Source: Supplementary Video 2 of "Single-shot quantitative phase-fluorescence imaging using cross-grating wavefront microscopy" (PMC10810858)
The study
The authors place a diffraction grating in front of a two-colour camera, so that one exposure gives both a fluorescence image and a label-free image of optical path difference (OPD, which depends on refractive index and thickness).

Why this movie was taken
To show the method on living cells over time. The text indicates COS-7 cells with mitochondria labelled by a MitoTracker dye. Top left (INT): transmitted red light, about 680 nm. Top right (OPD): darker brown is higher OPD. Bottom left (FLUO): green fluorescence channel, darker green is more signal. Bottom right is unlabelled, probably the mixed image of filtered OPD and fluorescence. Axes are in pixels; no scale bar. The printed clock runs from 0 to 255 s over 52 frames, so about 5 s per frame. The header says 40X objective, whereas the paper describes 100X, so the magnification is unsure.

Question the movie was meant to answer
What can be followed in living cells over about four minutes in each channel, and does anything change in position or signal?

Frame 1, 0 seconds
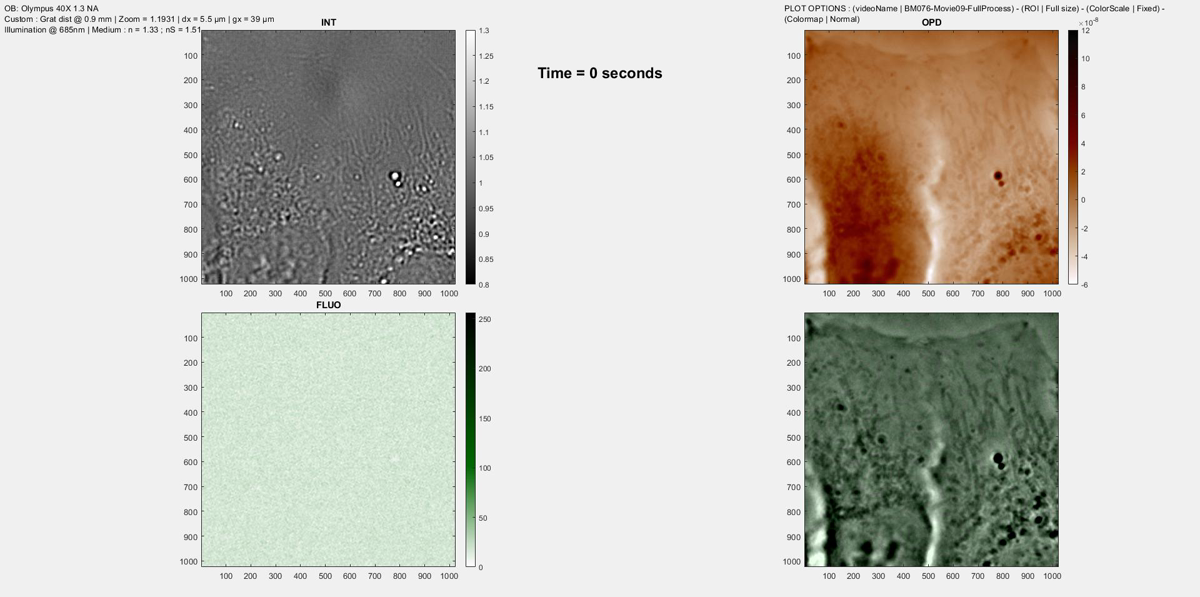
These are probably two neighbouring COS-7 cells, flat, adherent fibroblast-like cells from monkey kidney, separated by a low-OPD cleft that fades toward the upper lamella. OPD rises with thickness and with refractive index, so it reports packed protein and lipid without a label. The left cell is thick, with high OPD in its body. The right cell is thinner and carries dense round granules, probably lipid droplets or lysosomes, crowded around a smooth rounded area that is likely its nucleus. Both thin out into a lamella ending at a concave, arc-like edge, as expected where actin bundles span between adhesions. Fine threads run through the lamella; they could be mitochondria or actin stress fibres, and shape alone does not settle it.

In living cells, motors carry mitochondria and vesicles along microtubules, while actin remodels the edge over minutes. MitoTracker dyes enter mitochondria and, for many versions, accumulate because the inner membrane is negative inside, so the signal can test which threads are mitochondria.

At 0 s the fluorescence channel is uniform and near background, with no mitochondrial pattern. The dye may not yet have loaded, or excitation may be off or too weak; this frame cannot say the mitochondria are depolarised.

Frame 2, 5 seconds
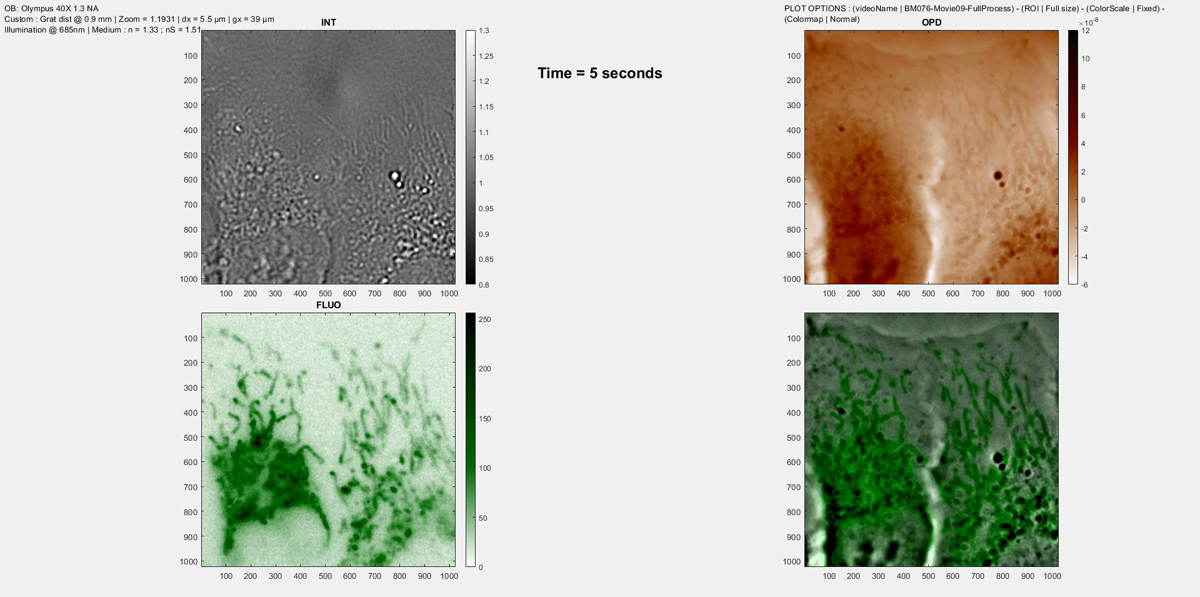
The mitochondria of both cells now stand out with MitoTracker, most likely because the excitation light came on. Signal appears everywhere at once within 5 s, while the OPD cell outlines barely change. Dye uptake or a sudden gain of membrane potential would probably be slower and less uniform, so the blank first frame probably showed loaded cells without excitation.

The left cell packs its mitochondria into a dense mass capping a signal-free dome, probably its nucleus; dense bodies there in the mixed image may be nucleoli. Curved tubules reach from this mass into the lamella. The right cell holds more scattered short rods and round bodies, which could be fragmented mitochondria or tubules seen end-on. Stronger signal in the left mass may simply reflect more mitochondria stacked in a thicker cell.

Many lamellar threads overlap MitoTracker in the mixed image, so at least those are probably mitochondria rather than stress fibres. Transport cannot yet be judged from a single labelled frame.

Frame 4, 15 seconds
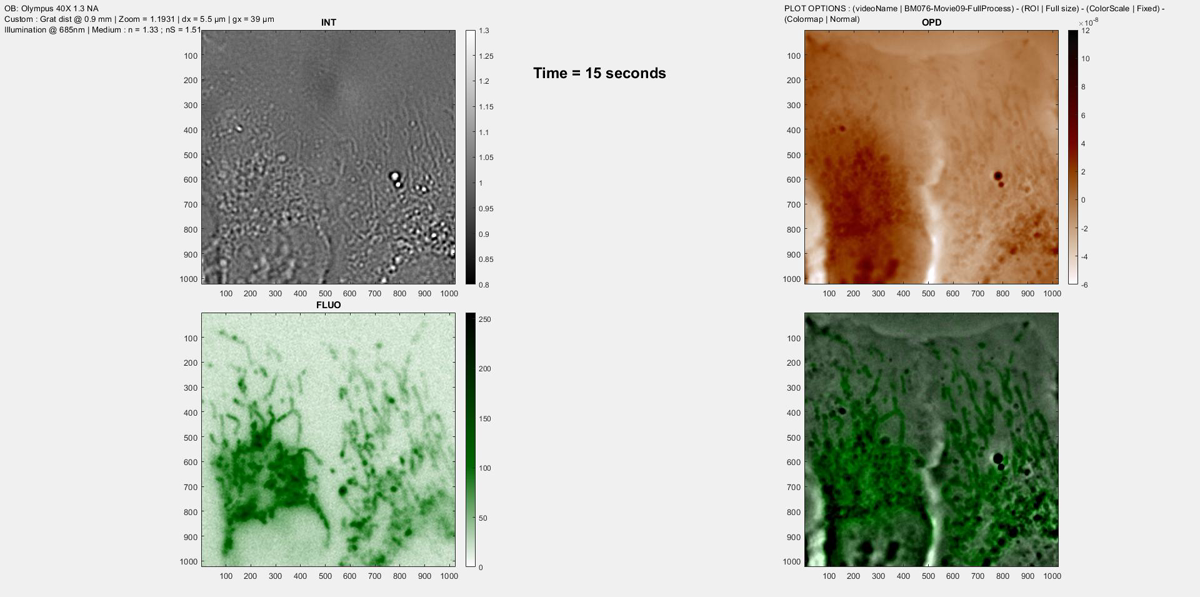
The mitochondria keep their overall layout for these 10 s, but MitoTracker dims in both cells. The left cell's perinuclear mass now shows paler gaps, and lamellar tubules weaken too. Photobleaching is the likeliest cause, because the loss began with the illumination and reaches both cells together. Depolarisation could also release dye, but the dome-like nucleus and surrounding cytoplasm do not visibly gain signal, which gives that reading little support.

A few mitochondria move or bend. In the left lamella, curved tubules that formed loop-like outlines have opened and straightened, while a branched tubule nearby persists. Microtubule motors or passive cytoplasmic motion could do this; three labelled frames do not show sustained directed transport.

Near the right cell's nucleus, the granules rearrange and some lose OPD contrast. They may be moving through the cell's depth, though a small focus shift would look similar. The dense pair farther out stays put, as do the cleft and the lamella's arc-like edge.

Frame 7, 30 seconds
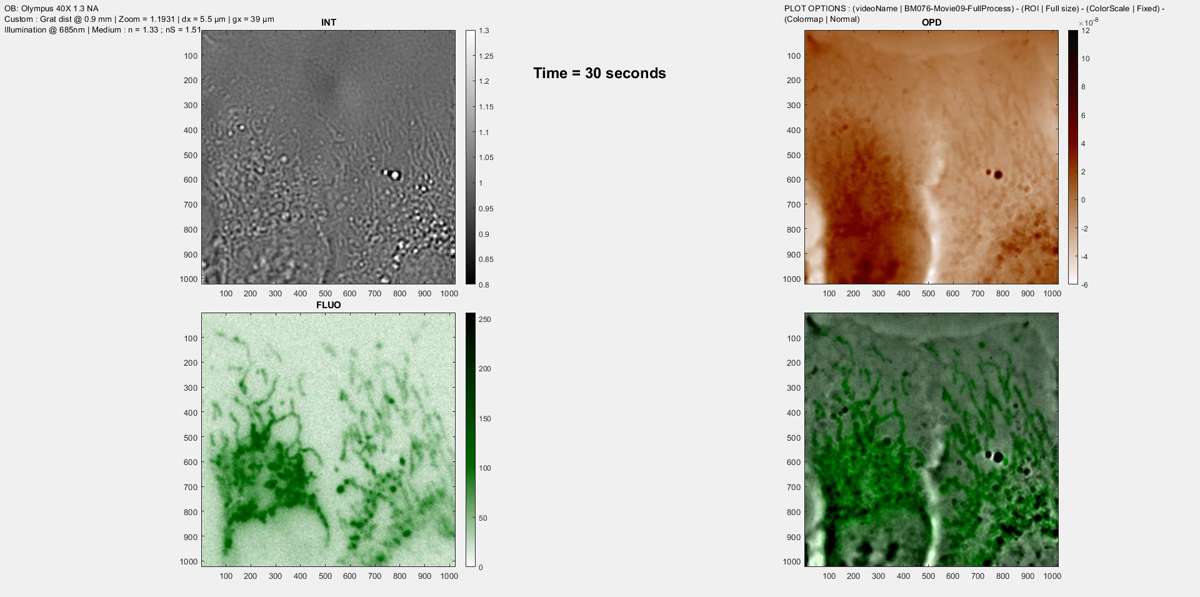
The right cell is moving individual organelles through a largely stable interior. The smaller of its two dense bodies, probably a lipid droplet or lysosome, passes from the rear of its larger neighbour around to the side facing the cleft, then separates, so the pair had not fused. Most of this displacement falls between 20 and 25 s, while the larger body hardly moves. A short burst like this suits a motor pulling along a microtubule, probably dynein or kinesin, though its track is unlabelled. Bulk cytoplasmic flow or a stage shift should have carried the neighbour along too.

The left cell's lamellar mitochondria curve again into rounded outlines after straightening earlier, while the branched tubule persists. This looks more like back-and-forth bending than net transport. MitoTracker fades only modestly, and the perinuclear mass looks more mesh-like, consistent with continued bleaching. The arc-like edge and cleft hold, so neither cell is visibly migrating.

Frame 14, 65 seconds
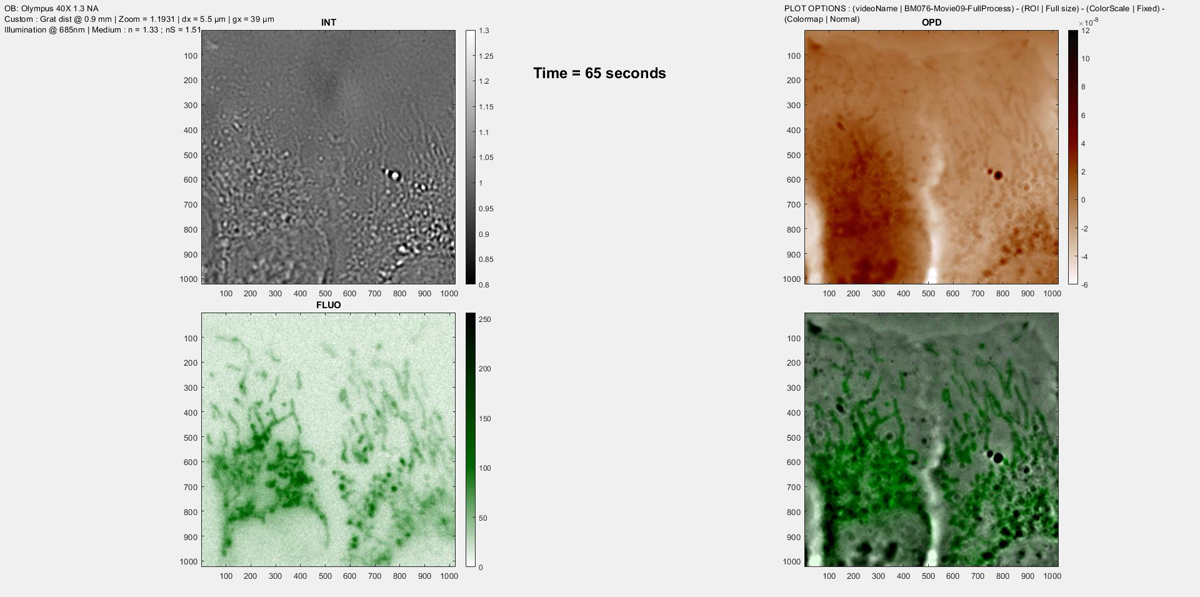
Both cells keep their mitochondrial networks in place, but the right cell shortens one tubule. A beaded tubule reaching from the perinuclear crowd toward the lamella stays continuous to 55 s, loses its inner end by 60 s and gathers into a clump nearer the lamella by 65 s. A motor or elastic recoil could pull in a tubule whose inner connection has given way; that end tilting out of focus would look similar. Nearby, a round mitochondrial body facing the cleft gains a curved tail, then gives way to separate spots by 50 s, with fission or tilting as alternatives.

In the left lamella, rounded mitochondrial outlines persist until about 40 s, then open by 50 s into straighter tubules, while the branched tubule remains. This strengthens the case for reversible bending. Light-induced stress can fragment mitochondria in other cells, but many tubules here stay elongated.

The smaller dense body drifts toward the lamella, up to about twice its contact distance from its neighbour at 45 s, and then partly back. Its earlier burst did not become a sustained run; it may be loosely tethered or switching between motors.

MitoTracker keeps dimming in both cells without a gain over the left nucleus, still favouring bleaching.

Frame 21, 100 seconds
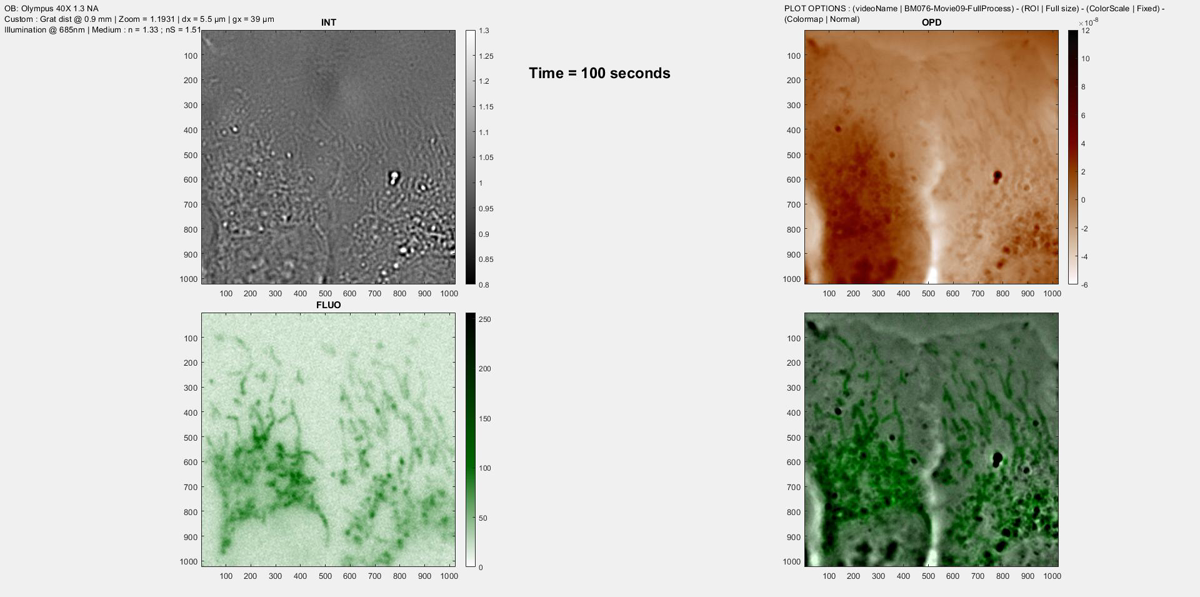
The right cell's smaller dense body swings around its larger neighbour, from the cleft-facing side back to the nucleus-facing rear. It draws into apparent contact by 75 s, passes along the flank by 80 s, and reaches the rear by 90 s, where it stays to 100 s. The larger body barely moves, so this is local motion rather than flow or stage drift. Returning to the side it left earlier strengthens the idea of a tether, perhaps a membrane contact or shared microtubule, with motors or cytoplasmic forces swinging it. The two outlines remain distinguishable, so fusion is not shown.

The right cell's mitochondrial clump stays compact to about 85 s, then lengthens toward the perinuclear crowd by 90 to 100 s, so the earlier shortening is being reversed. In the left cell, the inner arm of the branched tubule, continuous with the perinuclear mass until 90 s, shows a gap by 95 to 100 s; it may have divided there or dipped out of focus.

A left-cell granule lying faintly at the edge of the perinuclear mass shifts slightly outward and sharpens at 75 s, probably by rising into focus or clearing the mass.

MitoTracker fades further in both cells without a gain over the left nucleus, consistent with bleaching.

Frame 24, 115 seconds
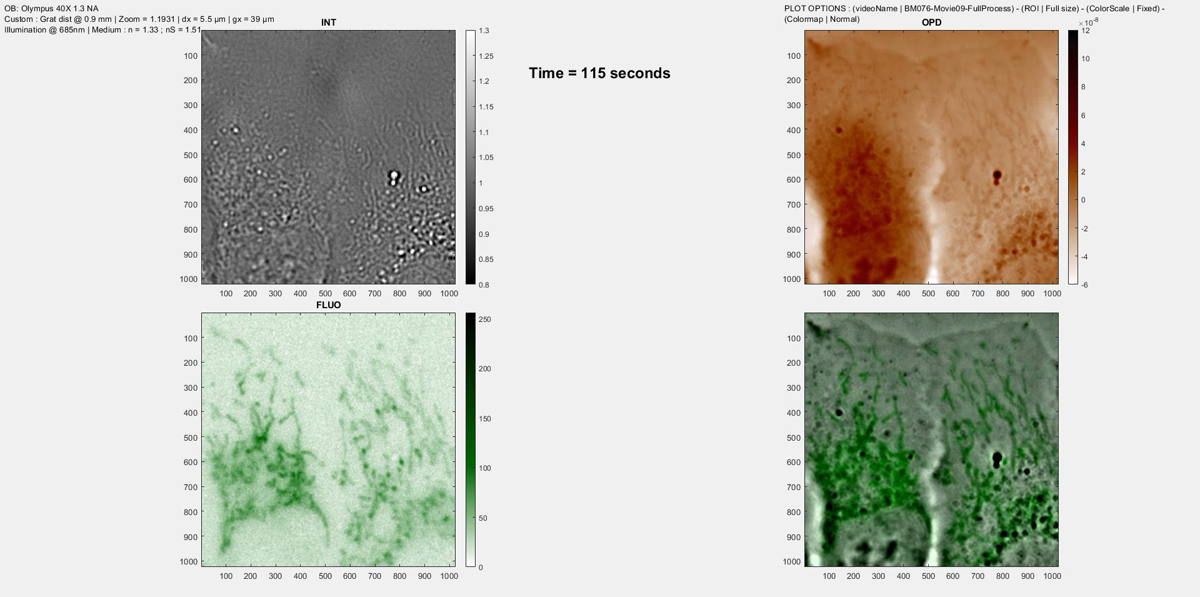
Two mitochondria continue opposite changes in connection. In the right cell, the tubule that had clumped extends back as a beaded thread and reaches the perinuclear crowd by about 110 to 115 s, so its shortening was reversible. Pulling by a motor along a microtubule probably drives this, although a second tubule entering the plane could mimic it. In the left lamella, the branched tubule keeps its branch point, but the gap between its inner arm and the perinuclear mass deepens. Bleaching alone would dim the gap and the arm together, so the link has either divided or left the focal plane.

The right cell's smaller dense body has paused. It stays against the nucleus-facing rear of its larger neighbour throughout these 15 s, only wobbling slightly, with the two outlines still distinct. Swings separated by rests fit a tethered organelle pulled intermittently, although contact alone does not prove a tether.

In the left cell, the granule beside the branched tubule loses much of its OPD contrast with little sideways motion, while the one on the cleft-facing flank dips only briefly and another in the lamella stays dense. Unequal changes suggest individual movement through depth rather than loss of contents. The arc-like edge holds.

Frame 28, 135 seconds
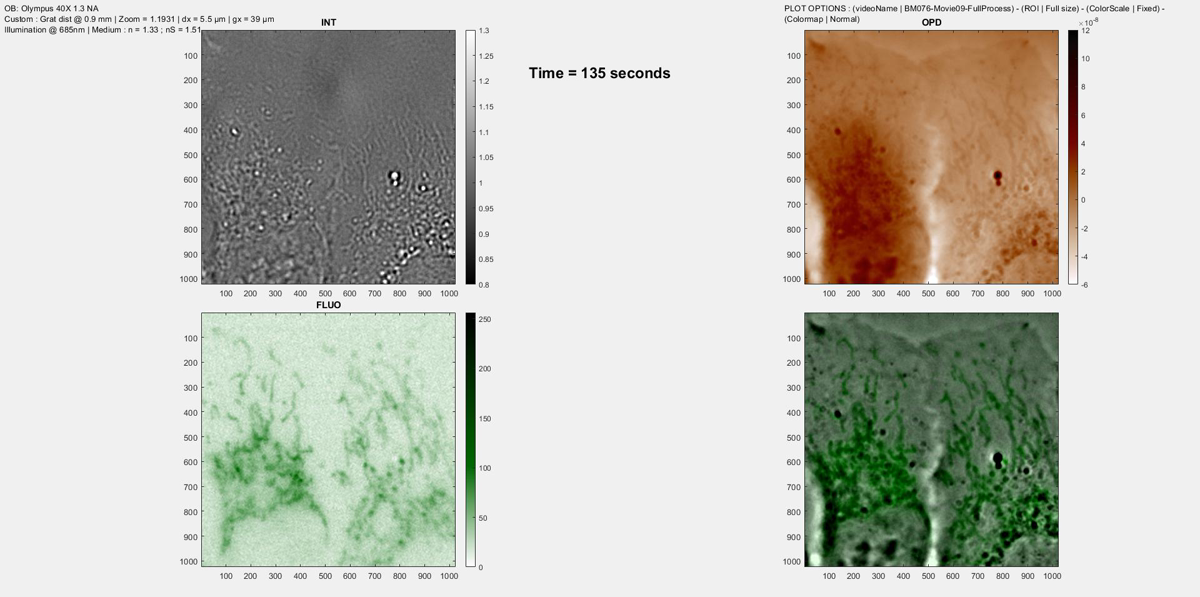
The left cell's branched mitochondrion comes apart at its branch point. The inner arm, already cut off from the perinuclear mass, keeps its link to the other two arms until about 130 s. By 135 s it begins to curve into line with the arm pointing to the lamella, and the third arm, which runs back to the mass, pulls away from the junction. Fission at a branch point fits, and the change in shape argues against simple fading, but one arm leaving the focal plane remains possible. Other lamellar mitochondria keep bending locally, now mostly as short, fairly straight tubules.

The granule beside this mitochondrion regains much of its OPD contrast by 120 s and shifts only slightly to 135 s. Recovery that fast fits movement through the focal plane far better than loss and rebuilding of contents.

The right cell's smaller dense body stays at its larger neighbour's rear, tilting slightly toward the cleft until 125 s and then back under it. Such confined motion remains consistent with a tether, but does not prove one.

MitoTracker continues to dim gently without a gain over the left nucleus. The arc-like edge holds, while the cleft's lamellar end shifts very slightly toward the left cell.

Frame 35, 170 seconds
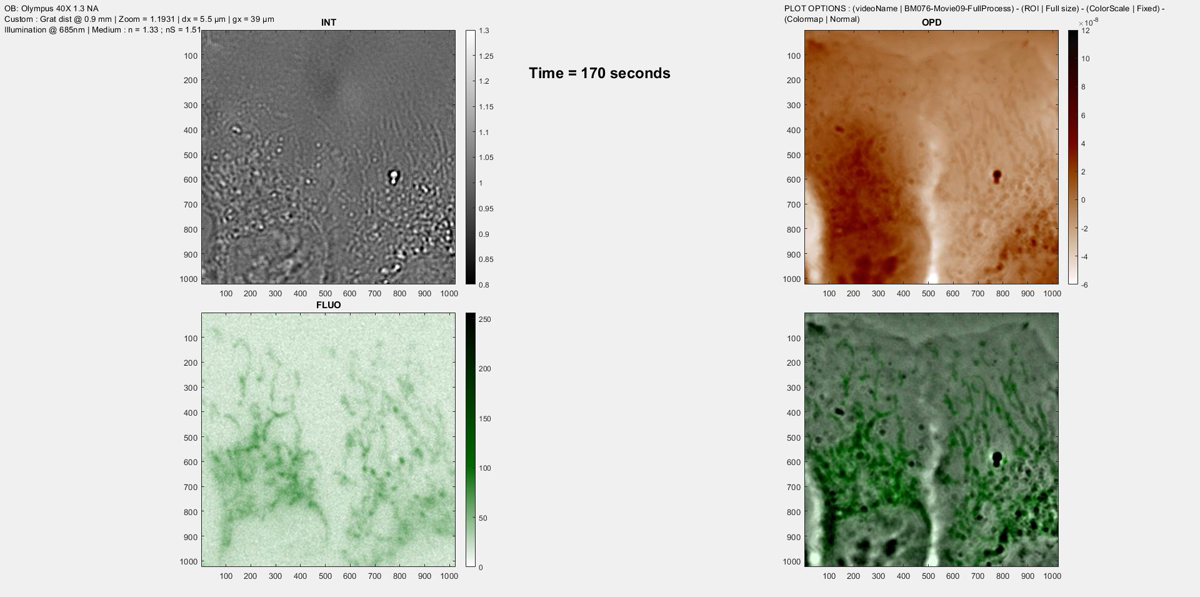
The left cell's mitochondria appear to reconnect in a new arrangement. The detached inner arm swings round and meets the tubule rising from the perinuclear mass at about 150 s; by 155 s the signal runs through without a gap, and by 165 to 170 s the two form one smooth arc around a dense granule. The third arm of the former branch stays separate. Fission followed by fusion is common within tens of seconds in HeLa cells and mouse fibroblasts [PMC3359327], so true exchange of partners is plausible, but two tubules crossing at different depths would look alike. Proximity alone does not show contact with the granule.

A second granule, near the lamella, changes from round to elongated or paired by about 160 s, perhaps as a neighbouring granule enters focus or moves alongside.

The right cell's smaller dense body rocks toward the cleft at 145 s, then returns to its neighbour's rear by 150 s and stays there, again fitting confined motion. The left nucleus's outline sharpens from about 150 s, so a small focus shift probably contributes to contrast changes nearby.

MitoTracker dims further, yet many tubules remain elongated, arguing against general fragmentation. The arc-like edge shows no clear advance or retraction.

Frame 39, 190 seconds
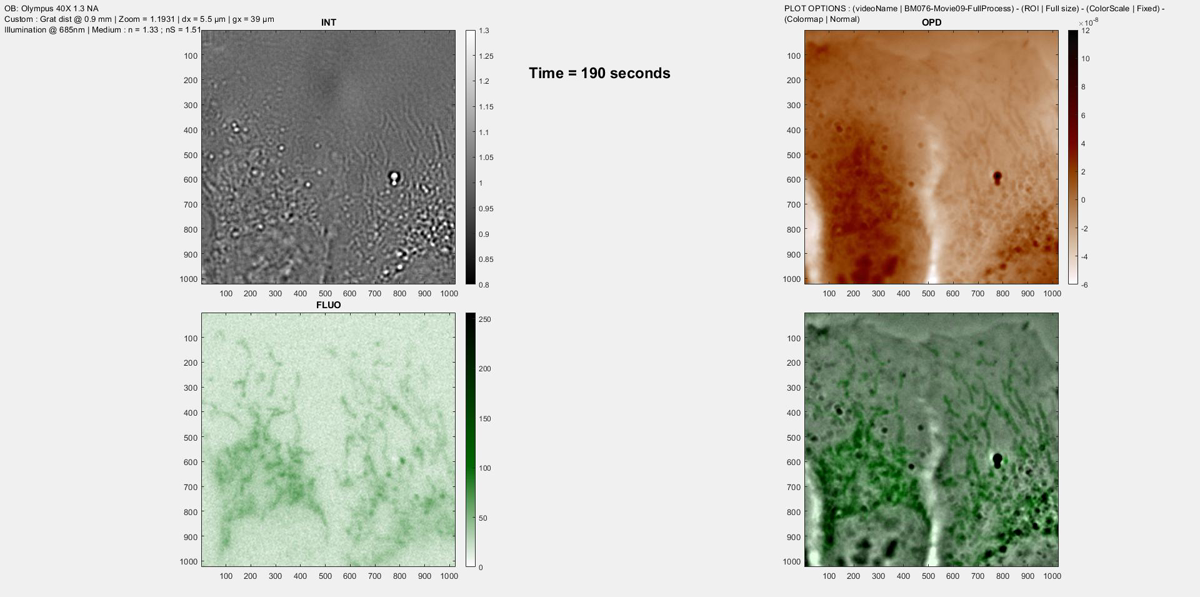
The left cell's margin begins to change shape beside its nucleus. By 190 s transmitted light shows a sharp dark line with a bright patch against it on the cleft-facing side, where the margin had been smooth to 180 s, and OPD rises slightly in the adjoining cleft. Cytoplasm is probably starting to bulge or fold outward, as in a small bleb or ruffle; no membrane marker is present to settle it.

The rejoined mitochondrial arc keeps its course around the dense granule but becomes more angular, with extra short tubules lying across its outer corner by 185 to 190 s. That it stays continuous supports a lasting connection, without proving fusion.

Two granules along the left cell's cleft-facing flank are both visible at 180 to 190 s. The one nearer the lamella fades at 175 s and returns by 180 s at almost the same place, which fits a dip through focus rather than transport.

The right cell's smaller dense body remains at its neighbour's rear, still consistent with confinement. MitoTracker is weaker in both cells, but long tubules persist in the right lamella; bleaching still fits. The arc-like edge holds.

